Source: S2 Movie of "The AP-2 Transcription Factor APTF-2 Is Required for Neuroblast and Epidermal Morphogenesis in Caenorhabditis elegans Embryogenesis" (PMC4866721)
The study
The authors examine what APTF-2, one of four AP-2-like transcription factors in the worm, does in embryonic development. They use the allele aptf-2(qm27), a missense mutation (glutamic acid to lysine) in the basic region of the DNA-binding domain, and follow embryos by DIC and fluorescence time-lapse microscopy.

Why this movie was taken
It compares the epidermis of a wild-type embryo (left panel) and an aptf-2(qm27) embryo (right panel), both expressing E-cadherin/HMR-1::GFP, which marks cell-cell junctions. Signal appears dark on a light background. Spinning-disk confocal imaging at 20°C; anterior is to the left according to the paper. Filming starts when two rows of dorsal epidermal cells lie side by side on the dorsal surface. The printed clock runs from 0 to 402 min over 68 frames, about 6 min apart. Scale bar 10 µm.

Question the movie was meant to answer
How do the arrangement and shape of the dorsal epidermal cells, and the overall shape of the embryo, change over time in each genotype, and do the two differ?

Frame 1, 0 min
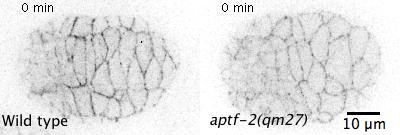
The dorsal epidermis of these embryos is a sheet of cells joined by adherens junctions, and HMR-1::GFP outlines each cell by marking those junctions. It begins as two rows, left and right, flanked by lateral seam cells. In wild-type embryos, other work shows that the dorsal cells become wedge-shaped, push pointed tips between their opposite neighbours and merge into a single row spanning the back. This rearrangement relies on actin and microtubules within the cells. The epidermis then encloses the embryo ventrally, and actomyosin contraction, chiefly in the seam cells, with anchored circumferential actin bundles, squeezes the ovoid into a worm. The experiment asks whether these steps need APTF-2, whose DNA-binding domain is altered by qm27.

Both embryos are still ovoid, with no elongation. In the wild type, rearrangement seems to be starting: tapered posterior cells meet along a zigzag border, while more anterior cells are already narrow, stretching across the back between strong lateral junctions. The mutant also has epidermal cells joined by HMR-1, so they have formed contacts, but they look more irregular in size and alignment. Its fainter junctions could reflect less cadherin, but embryo tilt or focal depth could do the same, and a slight stage difference could explain some of the disorder.

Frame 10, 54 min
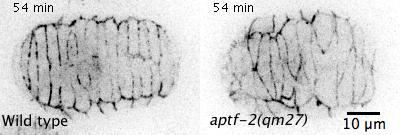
The wild-type dorsal cells complete most of their intercalation within about 24 minutes: the zigzag border disappears as wedge tips pass between opposite neighbours, leaving narrow cells that reach from one lateral border to the other. One late wedge toward the head is still crossing; its tip advances from about 55% to 83% of the back's width between 36 and 54 min, roughly 0.4 µm per minute. By 48–54 min, HMR-1 has strengthened along the lateral borders, while junctions between several dorsal cells have gaps near the midline. This may be the start of the cell fusion known to build the hyp7 syncytium, although the curved back leaving the focal plane could also cause gaps.

The mutant cells do lengthen and form wedges, so qm27 does not abolish shape change. However, one broad mid-body wedge ends a little short of halfway across at 12 min and still does at 54 min, so its advance has stalled instead of merely being slow. Cell widths and orientations remain uneven. Strong HMR-1 in many mutant junctions now argues against a general cadherin loss. Neither embryo has elongated substantially.

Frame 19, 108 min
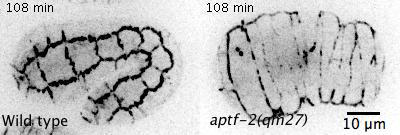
The wild-type epidermis has moved from rearranging to elongating. Between 72 and 84 min the embryo turns onto its side, exposing the lateral seam cells, so the sudden change in cell pattern is partly a change of view. The tail then bends beneath the body and extends toward the head, and by 108 min the seam forms a continuous hairpin. Several seam cells change from tall and narrow to squarer, lengthening along the body. This fits circumferential actomyosin contraction, with the thick HMR-1 junctions around seam cells probably carrying that tension to their neighbours.

The mutant remains ovoid, still showing its back. Many cells now span it, so intercalation progresses late, but the mid-body wedge whose tip ended short of halfway at 54 min never gets past the midline. Its blunt, HMR-1-rich tip stays 40–50% of the way across until 108 min and joins the persistent midline cluster, so at least one cell fails to interdigitate. Anteriorly, one junction shrinks to two dots inside a broad compartment, suggesting cell fusion, although junction breakdown is possible. By 108 min one lateral border curves inward at mid-body, probably as the embryo begins to bend or roll.

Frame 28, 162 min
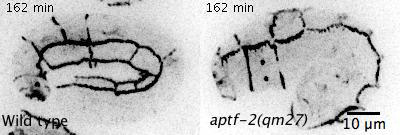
The wild-type embryo converts seam-cell shape change into whole-body length. By 120 min its tail lies beneath the head, and by 162 min the seam cells are long and low within a slimmer, folded body, as expected when circumferential contraction narrows the epidermis. From about 126 min its orientation jumps between successive frames, probably because body-wall muscles have begun twitching. In other work, twitching starts near 1.7-fold, and muscle activity is needed to elongate beyond twofold (PMC13072950). Three transverse junctions across the back of the head persist here.

The mutant bends ventrally and shows a connected but uneven seam row by 144 min, sharply bent toward the tail. It then rocks: its back faces us at 150 min, its side again at 156 min, and its back once more at 162 min. Such reversals suggest muscle twitching here too. Some seam cells lengthen, yet the body stays short, with a swollen posterior and a rounded, probably seam, cell at 162 min. The broad posterior compartment lacks internal junctions, consistent with dorsal fusion proceeding despite disordered arrangement. Ahead of it, two transverse junctions still flank the pair of dots, much as head junctions persist in the wild type.

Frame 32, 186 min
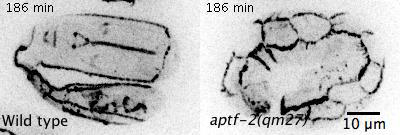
The wild-type embryo is now a slender, muscle-driven worm folded inside its shell. At 168 min the body has turned end for end, with slim seam cells tracing it around the fold and along a tail arm about three-quarters of the egg's length. It holds that pose until 180 min, then rolls abruptly, exposing a broad surface between two lateral borders by 186 min. The forked midline signal there could be the ventral epidermal midline or an internal epithelial lumen.

The mutant keeps its seam connected, but several of its cells stay broad and rounded, and the body remains short. Its head end swings about 8 µm between 180 and 186 min, and the two transverse junctions behind it close from about 11 to 5 µm apart as the neck folds. Their shorter, tilted look is therefore better explained by folding than by fusion. The large dorsal compartment still lacks cell borders, and the anterior dots are no longer visible. Short HMR-1 spurs along the seam border may be junction remnants or puckering under tension. If tension is present, it is not producing effective elongation. The rounded cell seen at 162 min now clearly belongs to the seam row.

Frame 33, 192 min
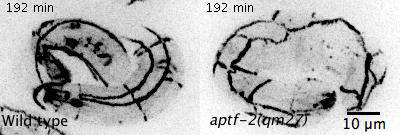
Both embryos have moved abruptly inside their shells, and the movement affects them differently because of their shapes. The wild-type body has rolled again, probably by muscle contraction, so the broad surface seen at 186 min gives way to long, closely paired lateral borders that sweep round the fold. These look like slender seam cells, with short transverse HMR-1 junctions marking where cells meet. The compact, knobbed HMR-1 structure at one body end is probably the lining of the mouth and pharynx.

In the mutant, the seam cells, the two inward-pointing junctions and the notch beside a dense HMR-1 patch, which marks the head end, all shift in the same direction around the periphery, so the whole body has probably slid round in its shell. The neck also unfolds: the two junctions spread from about 5 to 12 µm apart and again look as long as they did at 174 min. This quick reversal favours muscle bending over passive turning. The body stays short and wide, and its dorsal compartment remains free of borders. The two junctions are probably lasting boundaries between head and trunk epidermis, like those retained by the wild type, so they need not mean incomplete fusion.

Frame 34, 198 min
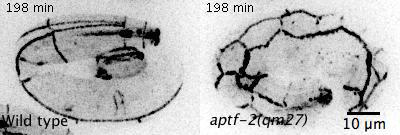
The wild-type embryo rolls again within one frame interval, as expected of an active, muscle-driven worm. The paired seam borders now lie along one edge of the folded body, and a broad epidermal surface faces us with almost no internal cell borders. One transverse junction runs inward from the lateral border and stops, while two shorter ones project from it at the bend. They may be boundaries the dorsal syncytium has not yet absorbed, or junctions curving out of focus. The compact, HMR-1-lined structure within the fold is probably a body tip or internal epithelium seen in cross-section.

The mutant does not elongate, but it deforms unevenly. Its dense patch, notch and the seam border beyond barely move, while seam cells on the opposite side roll into view as closed, broad polygons. The two inward junctions have drawn together around a small, puckered compartment, suggesting local contraction or folding. Such regional movement favours muscle twitching over passive sliding, though one interval cannot prove it.

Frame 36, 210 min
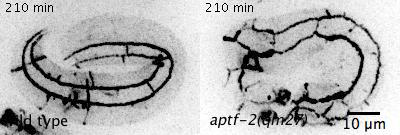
The wild-type embryo presents its side while it keeps moving, so this view shows how its elongation is organised. At 204 min the seam is one ribbon of even width running round the folds, with each cell several times longer than wide. By 210 min the body has moved again, and the ribbon narrows toward a slender end. Transverse HMR-1 junctions still divide the ribbon, so these seam cells remain separate. Short junctions leaving its inner border are probably boundaries between unfused ventral epidermal cells.

The mutant changes little until 204 min, then rolls, exposing a smooth stretch of seam round its bend. The cells followed there do not clearly lengthen, so the more worm-like look is mostly viewpoint. Cells toward the other end remain uneven, and the body is still short. The small compartment between the two neck junctions stays closed as it moves, so the neck probably remains folded there. Because those junctions and the seam cells beside them can be followed frame to frame from the dorsal view at 162 min, the border-free area within the curve is still the back, which supports dorsal fusion there.

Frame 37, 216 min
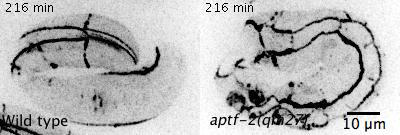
The wild-type embryo rolls again within this interval, as a muscle-driven worm does, so the even seam ribbon seen at 210 min gives way to a different face of the body. Paired seam borders now run along one arm and converge toward a slender end, while the other arm shows a broad surface almost free of junctions, as expected where epidermal cells have fused, though much of it may simply lie outside the focal plane. Two junctions still leave the seam's inner border, one of them beaded, so some neighbouring epidermal cells probably remain separate.

The mutant's outline hardly changes, yet its seam junctions travel round the bend while the dense patches on the opposite arm move the other way. The whole body has therefore slid round inside its shell. The seam cell followed along the upper arm keeps about the same length, so this is displacement without clear elongation. The small compartment I called stably closed now shows only a short spur, which favours a fold or tilted junctions.

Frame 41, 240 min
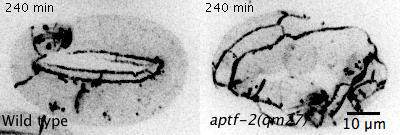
The wild-type embryo is still turning inside its shell, and side views now show how far the epidermis has lengthened. At 228 min one narrow seam ribbon runs almost right round the egg and overlaps itself, so the body is much longer than its shell and probably near threefold. Transverse HMR-1 junctions still separate the long seam cells. Short, spaced stubs project from the ribbon's inner, ventral border at 228–234 min, supporting the earlier guess of unfused ventral epidermal cells. By 240 min the body has rolled again. The dense, partly ring-like HMR-1 cluster near one end is probably the head, since another wild-type embryo, labelled for the junction protein HMP-1, carries a similar cluster at its head tip.

The mutant barely moves until 228 min, shifts by 234 min, then slides sharply by 240 min. The forked seam junction and the dense head-end patch travel about 8 and 11 µm round the periphery in the same direction, while the seam cell beside that fork keeps roughly its length. The same seam cells still border the broad surface, so it is the same back carried round, not a new face. Long quiet spells may reflect weaker or more constrained movement.

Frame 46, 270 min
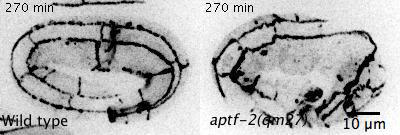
The wild-type embryo keeps rolling and bending, presenting a new face in every frame, as expected of active muscle. Its long epidermis repeatedly shows as an even seam ribbon, which at 270 min runs almost right round the egg while another part of the body lies folded within the loop. Transverse HMR-1 junctions still divide the seam, and single junctions end in the broad flanking surface, so some boundaries there remain unfused or run out of focus. At 246–258 min, fine parallel HMR-1 lines meet dense nodes near a body tip. This supports the tubular internal epithelium suspected at 240 min. Mouth and pharynx are likeliest, because an HMP-1-labelled wild-type embryo shows the same two-node rod at its head.

The mutant barely moves until 258 min, then shifts slightly by 264–270 min. One seam border fades and returns, probably by leaving focus. The seam cell beside the fork looks shorter by 270 min, from tilt or local contraction, so elongation still appears stalled although junctions persist.

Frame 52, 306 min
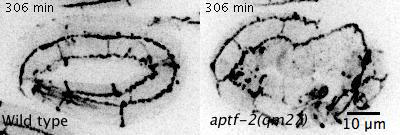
The wild-type embryo keeps rolling through a new pose almost every frame, so its muscles remain active, while its epidermis holds its elongated form. The seam stays an even ribbon of separate cells. At 294 min a second row of box-like cells lies alongside it, and one still shows a closed outline at 300 min. This strengthens the idea that ventral epidermal cells, probably P cells, remain unfused; in other work, P cells still form the ventral surface at hatching (PMC7181193). Fine HMR-1 lines repeatedly converge on dense nodes near a tapered body end, again fitting the mouth and pharynx.

The mutant barely moves until about 288 min. Its inner seam border then slopes gradually and, by 306 min, buckles into a notch, without the whole body sliding. That suggests local pulling or folding of the border-free dorsal region, by muscle or epidermal tension, but no lengthening results. HMR-1 at the folded neck corner separates into puncta at 276–282 min, merges again at 288 min and is punctate once more by 294 min. That reversal fits a fold moving in and out of focus better than junction breakdown. The seam cells nearby keep closed outlines, so general adhesion loss is unlikely.

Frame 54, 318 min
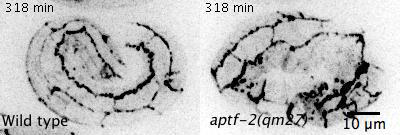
The wild-type embryo largely holds its pose until 312 min, then recoils by 318 min, with its body wound into a tight spiral, as active body-wall muscle would produce. The seam border on the concave side becomes thick and scalloped, while the opposite border stays smoother. Bending probably shortens and puckers the epidermis there, although HMR-1 clustering could add to the uneven appearance. Two short junctions projecting inward persist until 312 min, so those cell boundaries remain before the view changes.

The mutant moves piecemeal: by 312 min its seam cells shift round one end while the opposite border barely moves, and by 318 min that opposite corner sinks inward by about 3 µm. Over the same frames the compact head-end HMR-1 patch loosens into a string of puncta and a curved border appears beside it, so the head is probably twisting or internal epithelium is being displaced. This order fits local muscle pulling better than passive sliding. The seam cell between two trackable junctions keeps its length, so movement still brings no elongation. The notch persists, suggesting a lasting fold, and the neck puncta show no clear further dispersal, so junction breakdown remains unlikely.

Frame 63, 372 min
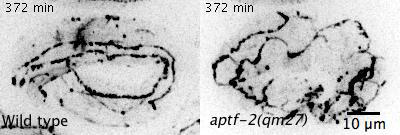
The wild-type embryo keeps folding its elongated body into a new pose almost every frame, a sign that its muscles stay active. Around 336–348 min several slender arms, edged by straight, nearly parallel HMR-1 borders, lie side by side in the shell, and by 372 min the seam loops round the fold again. The borders look beaded in some poses and smoother in others, so puckering during bending or partial focus is likelier than junction loss.

The mutant combines slow reshaping with one abrupt movement, and neither lengthens it. From about 336 min the notch in its inner seam border deepens beside a rounded arch, the end seam cell rounds into a closed oval, and the opposite angular corner becomes a lobe. This gradual lumpiness fits uneven epidermal tension, with tissue bulging where restraint is weak. At 366 min, however, the seam at the lobed end swings into a straight border as the whole outline spreads, then largely returns by 372 min, when the outer seam border sags inward. That reversal within 12 minutes suggests a muscle twitch. Gaps appear in HMR-1 near the lobe, so local junction weakening is again possible, though tilt could contribute.

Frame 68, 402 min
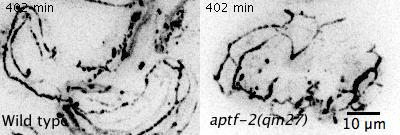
The wild-type animal has probably become a hatching larva. Until 378 min its body stays coiled in the egg-shaped space, but from 384 min a slender, seam-lined loop lies beyond that boundary, and by 396-402 min long arms cross the whole field. Its muscles would be driving the body against the shell, with enzymes probably weakening it. The shell is unlabelled, however, and a hatched neighbour could be overlapping, since a coil still seems confined at 390 min. HMR-1 still outlines slim, continuous seams, so the epidermis remains intact.

The mutant stays short and lumpy in the same place. The seam around its rounded end switches between a boxy outline and a narrow, curved strip, while the arch beside the notch rises to meet the outer border at 390 and 402 min. This reversible rocking suggests weak twitching more than steady tension. The lobe's border also fades and returns before fading again, so focus explains the gaps noted at 372 min better than junction weakening.

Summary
The embryonic epidermis is a junction-linked sheet that first rearranges and then squeezes the embryo into a worm. In the wild type, the dorsal cells begin as two meeting rows, and most interdigitate within about 24 minutes, with one late wedge still crossing at 54 min. By 108 min the seam cells are lengthening, and by 162 min the body is slim and folded. This fits circumferential actomyosin contraction, although the movie labels only HMR-1. Pose jumps from about 126 min suggest muscle twitching. Even seam ribbons persist at 210 and 306 min, and long arms lie beyond the egg-shaped space by 396–402 min, probably from hatching, though a neighbour could overlap.

The mutant cells form junctions, wedges and some seam elongation, but intercalate late and unevenly, and one mid-body wedge stalls just short of halfway from 12 to 108 min. The body stays short despite rolling, bending and rocking, and is lumpy by 372–402 min. Strong HMR-1 in both embryos argues against general cadherin loss. Several apparent junction losses in the mutant reversed within a frame or two, so folding or focus explains them better.

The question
The two genotypes differ, and the movie answers the question clearly for body shape but only partly for dorsal cells. Wild-type dorsal cells become narrow, parallel and back-spanning, and the embryo elongates severalfold. Mutant cells reach across later, at least one not at all, with uneven widths and orientations, and elongation stalls. The frames at 0–108 min best show arrangement; 108–162 min show the shapes diverging, and 210 and 306 min confirm it. The dorsal comparison is limited by tilt, rolling and possible stage differences at the start. One embryo per genotype shows neither frequency nor whether faulty intercalation causes the elongation failure. In the study's ventral movie, another qm27 embryo fails to enclose ventrally, so an unclosed belly, unseen here, could also stall elongation. Rescue confined to dorsal or ventral cells, in more embryos, would help separate these causes.

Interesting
First, the mutant's broad border-free region (162 min onward) is probably a dorsal syncytium formed despite disorder. The seam cells and neck junctions beside it can be followed from the dorsal view at 162 min, so it is unlikely to be a ventral opening. Missing borders alone do not prove fusion. A cytoplasmic photoconversion test would decide.

Second, a mutant seam stretch looks smooth and fairly even at 210 min, yet the body stays short. Contractile force may be present but poorly coordinated or transmitted. This is a guess, since viewpoint contributes. Laser cutting of junctions, with actin and myosin reporters, could compare tension between seam and dorsal cells.

Third, the mutant rocks at 150–162 min, folds and unfolds its neck at 186–198 min, and changes posture reversibly at 366 and 390 min, so complete paralysis probably does not explain its short body. I am fairly sure, but frames 6 minutes apart cannot resolve twitches, and weak muscle or faulty attachment remains possible. Fast imaging of muscle calcium and attachment markers would test this.

